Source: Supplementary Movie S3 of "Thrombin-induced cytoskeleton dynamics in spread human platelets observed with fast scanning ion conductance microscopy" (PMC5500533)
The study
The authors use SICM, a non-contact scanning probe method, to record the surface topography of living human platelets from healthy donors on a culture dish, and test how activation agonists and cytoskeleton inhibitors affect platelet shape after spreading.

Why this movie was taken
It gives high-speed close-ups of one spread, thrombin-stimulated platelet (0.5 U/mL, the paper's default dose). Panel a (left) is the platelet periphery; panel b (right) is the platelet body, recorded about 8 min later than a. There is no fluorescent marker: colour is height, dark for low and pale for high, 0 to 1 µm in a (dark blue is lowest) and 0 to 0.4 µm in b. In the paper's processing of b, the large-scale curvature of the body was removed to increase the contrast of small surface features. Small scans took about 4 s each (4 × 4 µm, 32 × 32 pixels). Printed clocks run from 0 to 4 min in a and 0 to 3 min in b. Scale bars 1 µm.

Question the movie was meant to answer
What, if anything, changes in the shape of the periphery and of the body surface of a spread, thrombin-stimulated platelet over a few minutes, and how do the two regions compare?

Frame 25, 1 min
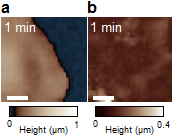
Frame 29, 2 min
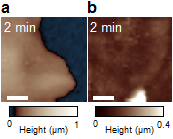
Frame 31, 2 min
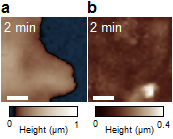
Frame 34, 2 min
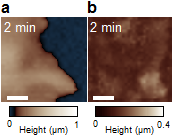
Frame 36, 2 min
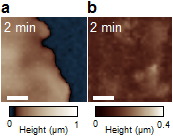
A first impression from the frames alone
A tall, mobile dorsal protrusion skirts the body, turns inward, splits in two and is reabsorbed. Seen: a protrusion reaching or exceeding the 0.4 µm scale enters at one corner (23-25), sinks along the border (26-27), reappears tall (29), moves inward as a compact mound (31), flattens (33-34), and divides into two bumps that separate by about 1 µm (36-38) and fade by 43. The other bumps stay put, so drift does not explain it. Inference: a mobile dorsal ruffle or membrane fold whose actin support breaks up. A bleb, or two separate protrusions, remains possible because most of it left the view in frames 26-27. A rigid granule would not be expected to change shape and split like this.

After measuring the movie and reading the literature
Moving bump on platelet surface breaks and fades
On one thrombin-activated platelet, a tall moving bump turns in from the border of the view, breaks into smaller bumps that separate by about one micrometre and fades in about a minute; the source paper already shows the central part of this same event in a figure.

Thrombin keeps a spread platelet restless: waves run round its thin edge and bumps wander over its body. The first reader picked one body bump that enters at a corner, follows the border, turns inward, divides and disappears. 

What cannot be tested comes first. Nothing in this movie labels actin, membrane or granules, and no drug was given to this platelet, so the cause of the bump and of its break-up is inference. 

The event itself is real. Against 11 nm of noise the mound rises about 290 nm above baseline and clips the 0.4 µm scale in frame 29. On the border it is above the quiet maximum in frames 24, 25, 26, 28 and 29, with positions advancing steadily, but not in frame 27. It turns inward by frame 31, spreads, and separates into two bumps up to 1.04 µm apart with a clear dip between them; the lower bump is weak. A third lobe stays near the corner. Regional volume falls from 0.12 to 0.02 µm³ by frame 43, although a faint spot of about 60-70 nm persists. Stage drift is at most 0.06 µm. 

Other movies suggest what kind of thing it is. Body bumps were more frequent in 10 of 10 live thrombin panels than in 5 of 6 quiet ones (unstimulated, before thrombin, after cytochalasin D, after EHNA, fixed). The sixth, after ciliobrevin D, does not fit, and one live panel, before Y-27632, is barely higher than the cytochalasin-treated one. Blebbistatin and Y-27632 did not lower counts, one platelet each. By eye, a ridge comes onto the body and breaks into spots in 2 of 5 movies, S2 and S6; splitting was not counted. Together this favours a moving ridge over a bleb or granule for this one event, at about 75%. 

It is not new. Figure 1d, bottom row, shows this event: one mound at 0 s, two arrows from 4 s, two diverging traces; its shapes match frames 31-40 by eye. Supplementary Fig. 1d shows several protrusions from one vanishing wave, and Fig. 4 gives the drug effects in seven platelets per group. In microglia, ruffles 0.4 µm high fold back and dorsal actin waves move in at about 42 nm/s. 

What is left is descriptive: the border path, the third lobe, and a slowing from 80-90 to about 35 nm/s, in a single event. A wider, faster scan with an actin label would be needed to go further.

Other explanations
Two separate features in frames 24-26 and 28-29, about 25% (does not exclude the ridge explanation): for, frame 27 is within quiet range. Against, position advances steadily 0.5, 0.9, 1.1, 1.8, 2.05, 2.2 µm. 
Two features that merely overlapped in frames 31-34, about 15%: for, 125 nm pixels and clipping could hide a gap, and the paper draws two traces from one outline. Against, a single peak dominates in 31-33. 
Bleb, about 12%: for, it grows within one frame and is rounded. Against, lateral travel and fragmentation; as a group, bumps persist in blebbistatin and Y-27632 (one platelet each), though that was not tested on this event. 
Granule or surface particle, about 8%: against, it changes shape and loses volume; not labelled. 
Drift, pipette or filter artefact, about 3%: against, texture shift at most 1.2 px, the event spans over 10 scans, and counts are low in fixed and unstimulated platelets. The rolling-ball filter may alter heights and dark rims.

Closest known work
Nearest, PMC5500533 (source, opened): the same event in Fig. 1d and the same class in Suppl. Fig. 1d. Left as new: only the early border path, the third lobe, and the height, volume and speed course of one event. 
PMC6705860 (opened at passages): microglia ruffles 0.40 µm high fold back onto the body; dorsal actin waves move in at about 2.5 µm/min (42 nm/s) and disappear. Same: height, inward travel, loss. Differs: cell type; no splitting found in the passages read. 
PMC11961229 (opened at passages): SICM of platelet volume; no such event in matched passages. 
Openings of abstracts only: PMC4289068, PMC5481797 (circular dorsal ruffles as actin waves), PMC4458878 (platelet actin nodules), PMC12355061 (SICM of confined platelets).

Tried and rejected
First height calibration failed (wrong rows, residual 164 grey levels) and was discarded. Drift and frame repeats tested and excluded for the body panel. Volume conservation at the split: falls from 0.112 to 0.076 µm³ in frames 34-37, which does not support simple division of one conserved object, but border contact and filtering make it inconclusive. Threshold test of the bump counter kept the main ordering but showed overlap for ciliobrevin D and a near-overlap for Y-27632. The counter also detects folded edge ridges. Dropped from the first filing: 'clear' repeats as a class-wide claim, and frame 26 as noise.

